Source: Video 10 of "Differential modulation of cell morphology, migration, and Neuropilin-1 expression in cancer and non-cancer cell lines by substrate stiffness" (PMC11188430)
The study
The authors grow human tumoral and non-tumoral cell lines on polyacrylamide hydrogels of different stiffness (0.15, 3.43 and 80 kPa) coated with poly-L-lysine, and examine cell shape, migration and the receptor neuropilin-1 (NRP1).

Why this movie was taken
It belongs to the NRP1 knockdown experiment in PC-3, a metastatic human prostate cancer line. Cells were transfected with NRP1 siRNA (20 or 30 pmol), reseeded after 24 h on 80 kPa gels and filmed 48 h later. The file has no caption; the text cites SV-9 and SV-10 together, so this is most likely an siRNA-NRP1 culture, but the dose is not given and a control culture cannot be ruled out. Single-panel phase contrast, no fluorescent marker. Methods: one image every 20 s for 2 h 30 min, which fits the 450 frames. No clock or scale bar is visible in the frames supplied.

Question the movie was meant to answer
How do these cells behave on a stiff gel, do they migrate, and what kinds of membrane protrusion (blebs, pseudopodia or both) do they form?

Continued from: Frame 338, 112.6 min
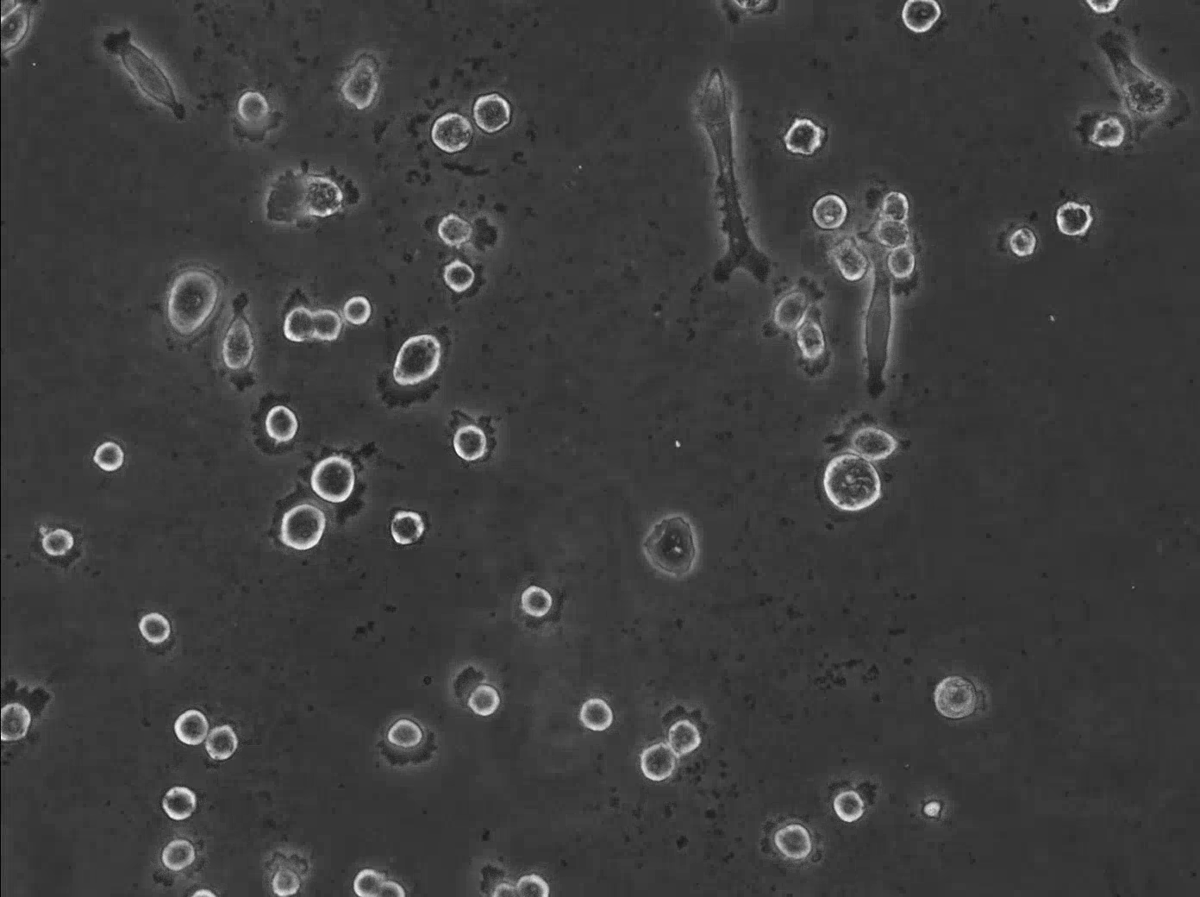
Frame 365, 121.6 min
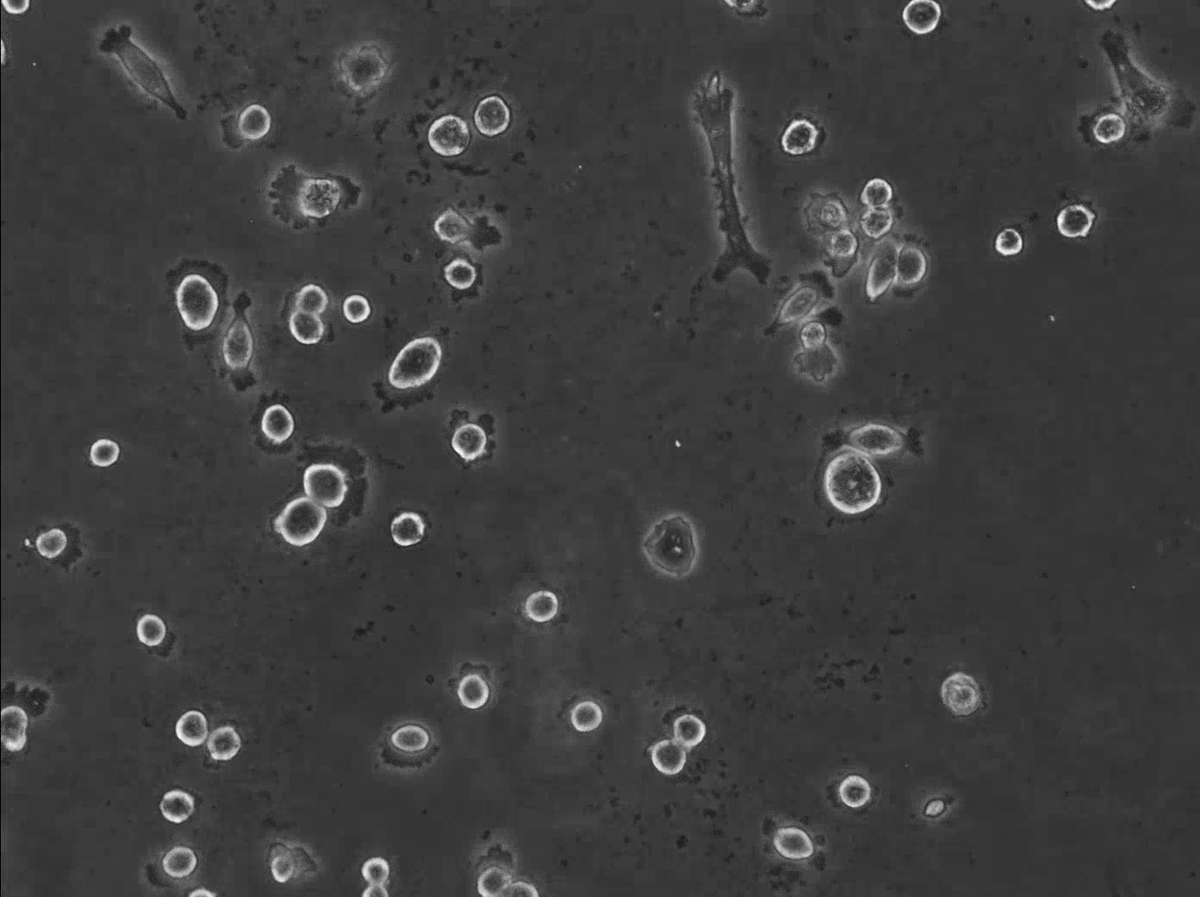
Stored tension has now outlasted the grip of the crowded group's pointed spindle. It stays extended through 118.6 min, though its club-like free end has already thinned to a narrow point, and by 120.3 min it is a teardrop pressed against a round neighbour. Gradual loss of tip adhesion therefore probably preceded sudden actomyosin recoil toward the end held by the group, giving displacement without crawling.

Its neighbours are spreading. A round cell in the group loses its halo from about 118.6 min and gains an all-round skirt. Of the two ovals below the long spindle, the upper flattens into a pointed shape, while the lower pulls its body into a small ball against its partner as a broad fan grows on the far side by 116.9 min, so protrusion again fails to carry the body with it.

Elsewhere, one small lower cell drifts onto its one-sided lamella, which shrinks, another short step. Two trio members pivot about a quarter turn yet stay joined, suggesting firmer contact with each other than with the gel. The long-lived knob on the small left-edge cell moves out from the margin and comes away as a bright speck by about 119 min; it is shed rather than retracted, so it was not a bleb cycle. The long spindle holds.

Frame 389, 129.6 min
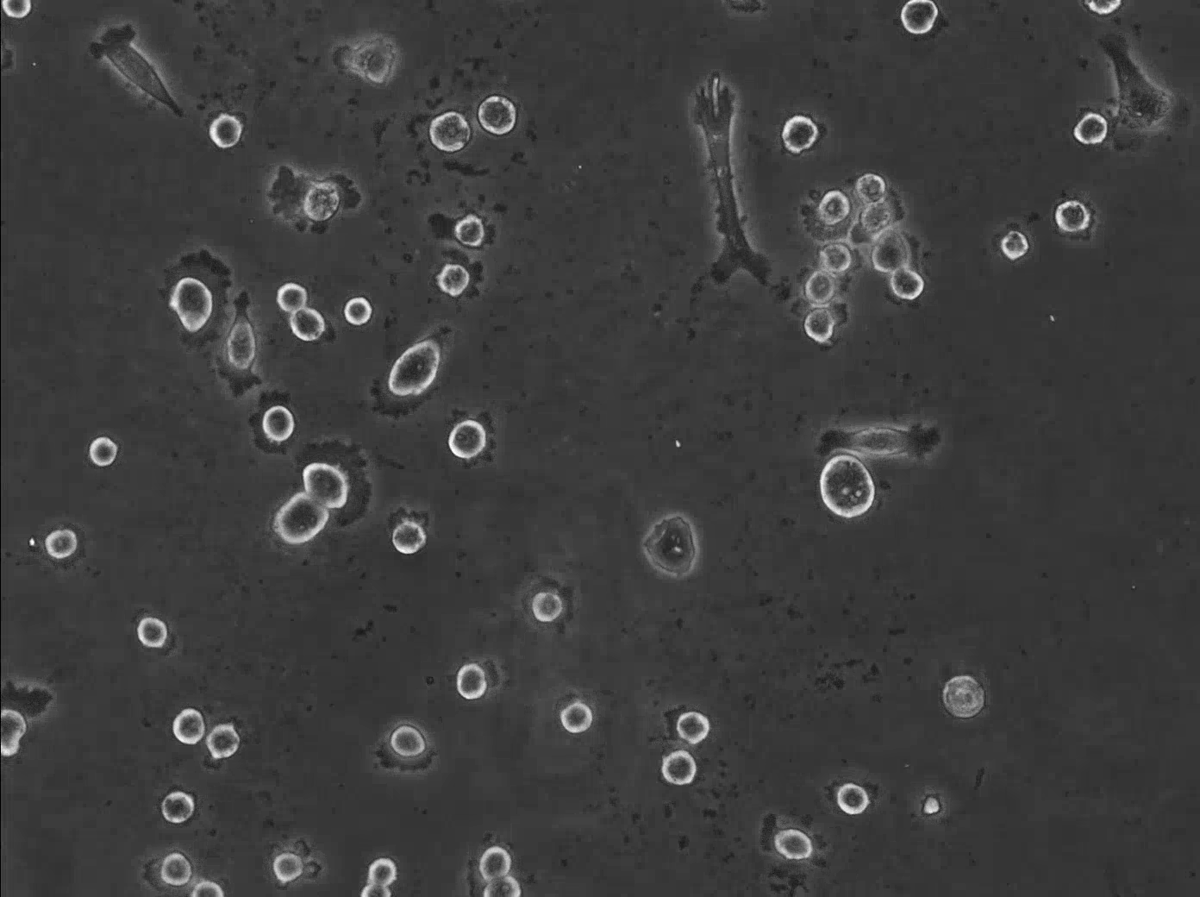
Contraction is clearing the flat edges from the crowded group, while elsewhere lamella-led steps end without a renewed front. The fan beneath the group narrows to a point between about 125 and 126.5 min and is gone by 128.3 min; its cell and the pointed one above become round and bright but stay in contact. The all-round skirt in the group likewise gives way to a compact body over a remaining fringe, so spreading there lasted only minutes. Cortical tension has probably outpaced actin-driven protrusion again.

The small cell near the upper-left spindle drifts nearly one diameter onto its one-sided lamella, steadily after 124.3 min, which fits crawling better than recoil; the lamella then disappears. Another small cell shifts about half a diameter onto its lobes and rounds up, mainly between 125 and 128 min, then forms a lamella on the opposite side by 129.6 min, again reversing its polarity.

The oval above the large round cell stretches into a flat spindle with lamellae at both ends. One touching pair separates while another pivots but stays joined, so cell contacts vary in strength. Blebbing remains unresolved; the long spindle holds.

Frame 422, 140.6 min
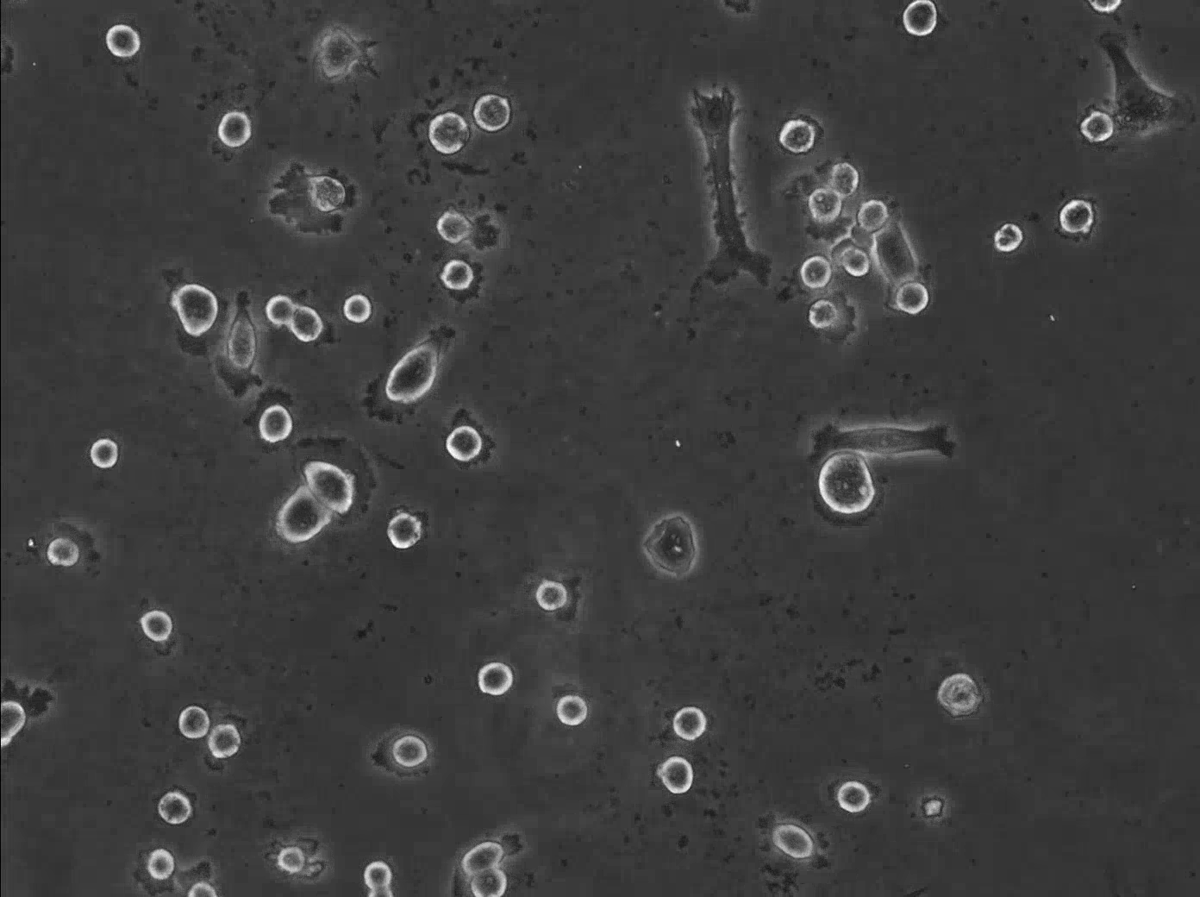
Stored tension has now overcome another spindle's grip, while the most firmly attached cells keep spreading. The upper-left spindle stays extended until about 131.3 min, then collapses within roughly 20 s to a compact body near its broad upper end, and is almost round by 133.3 min. Its narrow tip probably failed under actomyosin pull: fast displacement without crawling.

Two lamella-led shifts are slower. The petal-topped cell advances more than half its width toward its lobed side, mostly after 135 min, ending with a ragged fringe behind. This adds to earlier steps in much the same direction: it now lies roughly two and a half compact-cell diameters from its position at 66 min, the best case for migration so far. A small round cell shifts onto its one-sided lamella from about 133.3 min and drifts on slightly after that edge disappears, a single short step.

In the crowded group, one domed cell flattens into an elongated bridge between round neighbours, clearest from 137 min. The two-ended spindle above the large round cell lengthens, and the upper-right candidate flattens into a concave triangle, suggesting pull between several adhesions rather than travel. The long spindle stays anchored; blebbing remains unresolved.

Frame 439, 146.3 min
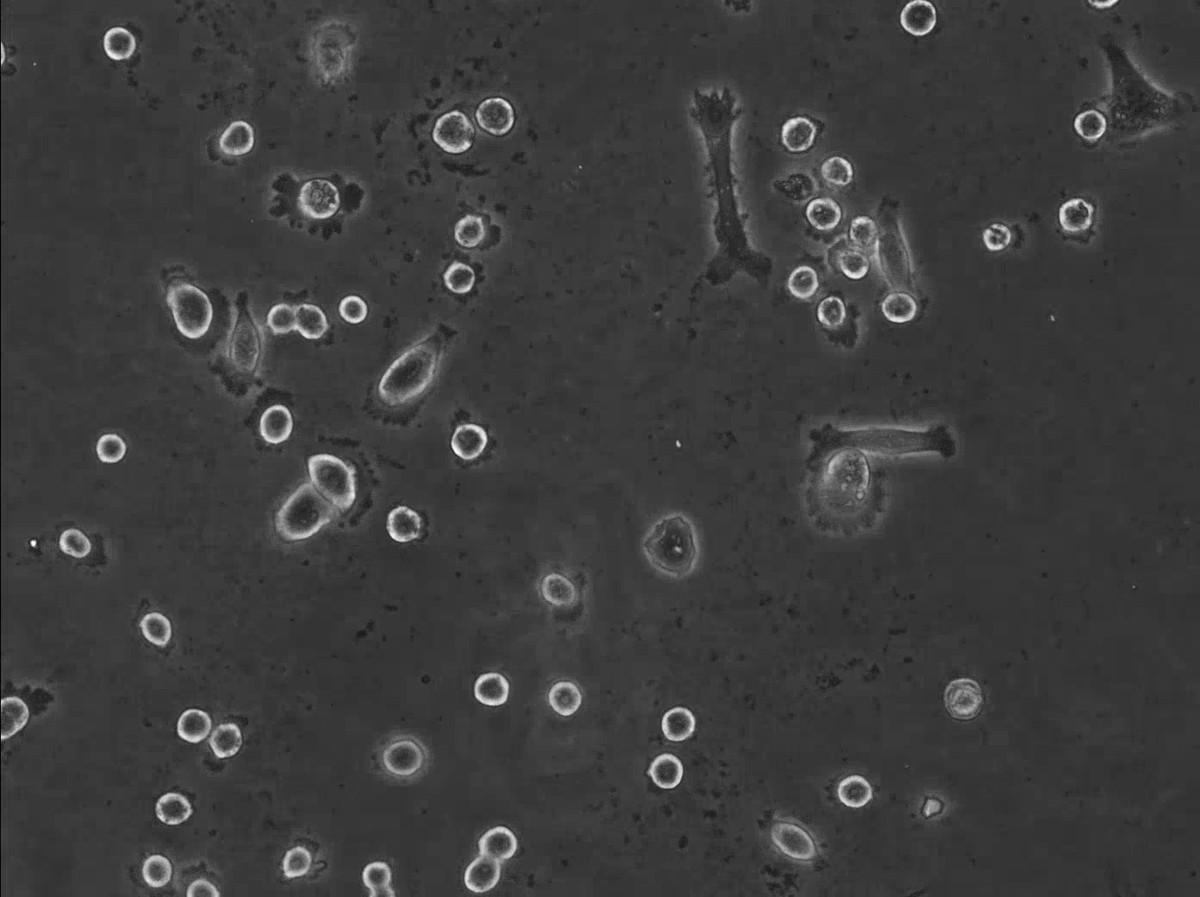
The largest round cell has abruptly switched from a tall, contracted state to spreading. It is still a bright dome at 142.7 min, but then its halo fades, and by 146.3 min a low, granular body sits in a broad, toothed skirt around the side free of its spindle neighbour. Cortical tension probably dropped while actin polymerization drove the edge outward; the advancing skirt argues against simple collapse, though the rounded bodies now visible inside could be vacuoles.

The left petal-fringed cell does the opposite: its body rounds up over lobes that now surround it, losing its polarity again.

Lamella-led steps recur. The small cell with the side fan moves about half a diameter onto it, mostly after 144.3 min, as the fan shrinks. The upper member of the bottom pair rounds onto its lamella, which disappears, by about 145.3 min.

In the crowded group, the bridge narrows to a point and loses its upper neighbour, while two round cells separate beside a persistent dark, lobed patch. The long spindle holds, and no bleb cycle is resolved.

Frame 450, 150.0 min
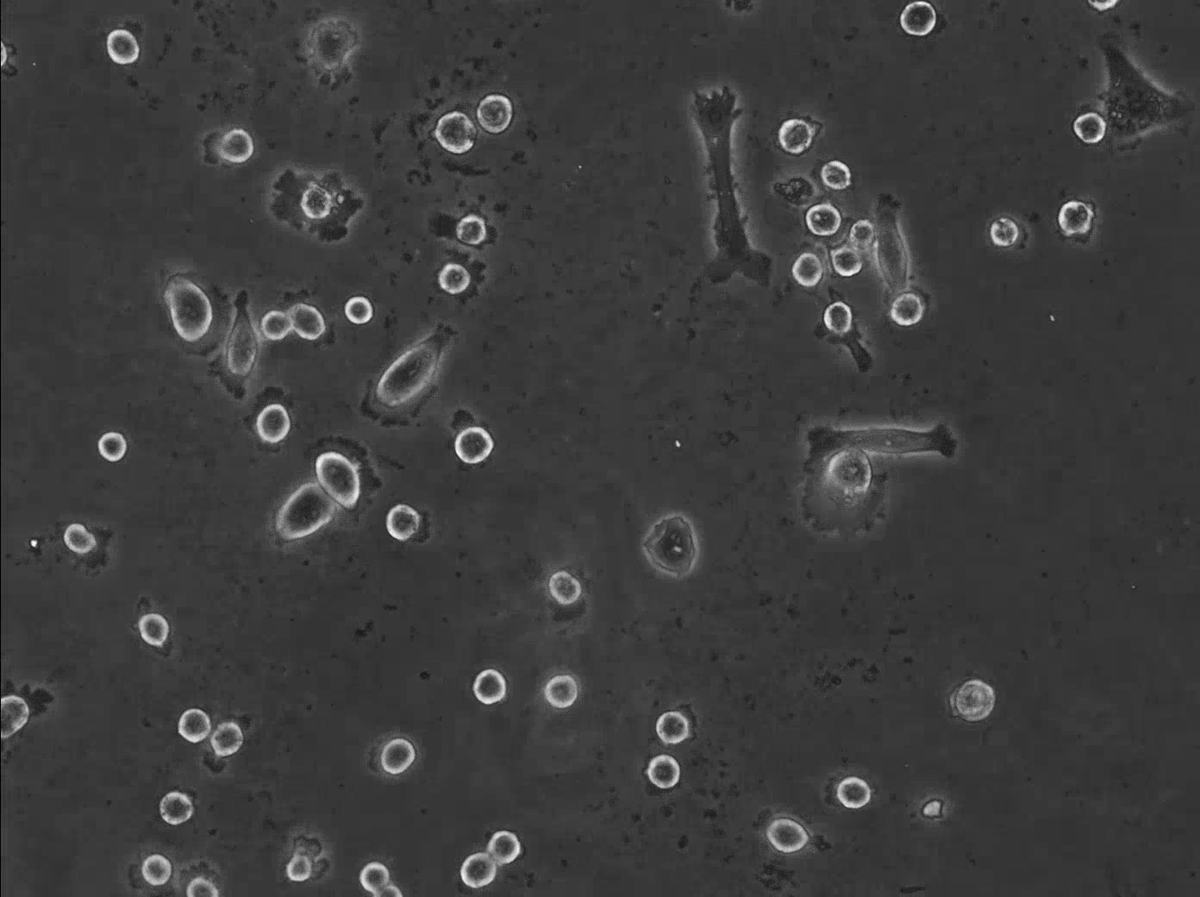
The cells are still rebuilding their adhesions as filming ends, and a protrusion again does not commit its cell to a direction. The lowest cell of the crowded group narrows its broad lamella from about 147.7 min into a long, club-ended pseudopod while its body barely moves; continued actin-driven extension at the tip, with retraction of the flanks, would explain this. A small cell left of the long spindle loses its one-sided lamella by 148.3 min and has one on the opposite side by 149.3 min, a complete reversal within 3 min.

The left petal-fringed cell flattens to a small body over a wide granular sheet, mostly by 148.3 min. The largest cell keeps its new skirt as its body compacts at the spindle side, supporting live spreading. The oval near the bottom rounds up instead.

Overall, flat pseudopodia, recoil and short steps dominate, and no repeated bleb cycle was resolved. Most compact cells end within a diameter of where they started. The clearest exception is the petal-topped cell, about three compact-cell diameters from its 66-min position after intermittent steps in much the same direction. Without a control, none of this can be assigned to NRP1 loss.

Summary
These PC-3 cells continually trade adhesion against contraction on the stiff gel. Flat, lobed lamellae, probably actin-driven, anchor cells, while actomyosin tension probably pulls their bodies into tall, round shapes. At 0 min rounded cells, spindles and spread cells coexist. By 12 min several combine a compact body with a basal skirt. Skirts later become one-sided or two-ended, but polarity often reverses.

Extended cells repeatedly lose one end and recoil, much of the collapse falling within 20-40 s: at about 22.7, 33.7, 62.8, 92.5, 118.6 and 131.3 min. Slower steps of roughly half to one diameter, usually lamella-led, occur at 67.2–71.5, 77.5–85.5, 85.5–95.2 and 124.3–129.6 min, then stop as the front is lost. Rounding is often reversible; cells in the crowded group respread at 71.5–77.5 min, and the largest round cell spreads after 142.7 min. The long spindle remodels its ends but stays anchored throughout.

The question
The movie answers partly. Pseudopodia are clear: petal-like lobes (12–42.1 min), one-sided lamellae (77.5–85.5 min), opposing lamellae (104.2–112.6 min) and a club-ended extension (150.0 min). Blebs are unproven. Of the three most bleb-like features, the bead at 25.4–29 min starts away from its cell and is drawn in, so it is probably tail membrane; the knob at 99–119 min lasts about 20 min and is shed; the bulge at 65.8–67.5 min has bleb-like timing (10–30 s expansion, 1–2 min retraction, PMC4632591) but sits on a tip that had just withdrawn. Lumpy margins remain undecided. Migration is limited: of 23 compact cells that could be followed throughout, median net displacement is about 0.45 cell diameter and two exceed 1.5. One ragged, petal-topped cell does better, covering about three compact-cell diameters from 66 to 150 min in intermittent steps, so slow crawling is likely in a few cells. Without a confirmed condition or control, an NRP1 effect cannot be judged.

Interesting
First, bodies often move onto a lamella, which then disappears without a replacement front. Adhesion may build without stable polarity. I am fairly sure of the pattern, not the cause. Tracking lamella and body positions with Rac/Rho reporters, in control, knockdown and rescued cells, would test it.

Second, in the six clear recoils the body goes toward the broader or cell-contacting end, suggesting that narrow tips are the weakest adhesions. Confidence is moderate because adhesions are unlabelled. Paxillin imaging with traction force microscopy, plus myosin inhibition, would test whether tip adhesions fail under tension.

Third, a flat, angular cell keeps almost exactly the same outline from 0.0 to 150.0 min while its neighbours remodel. It could be stably adherent, quiescent, or dead and still attached. The stillness is clear; its meaning is not. A viability dye and live actin imaging would separate these, and adding NRP1 staining would show whether its knockdown level differs.

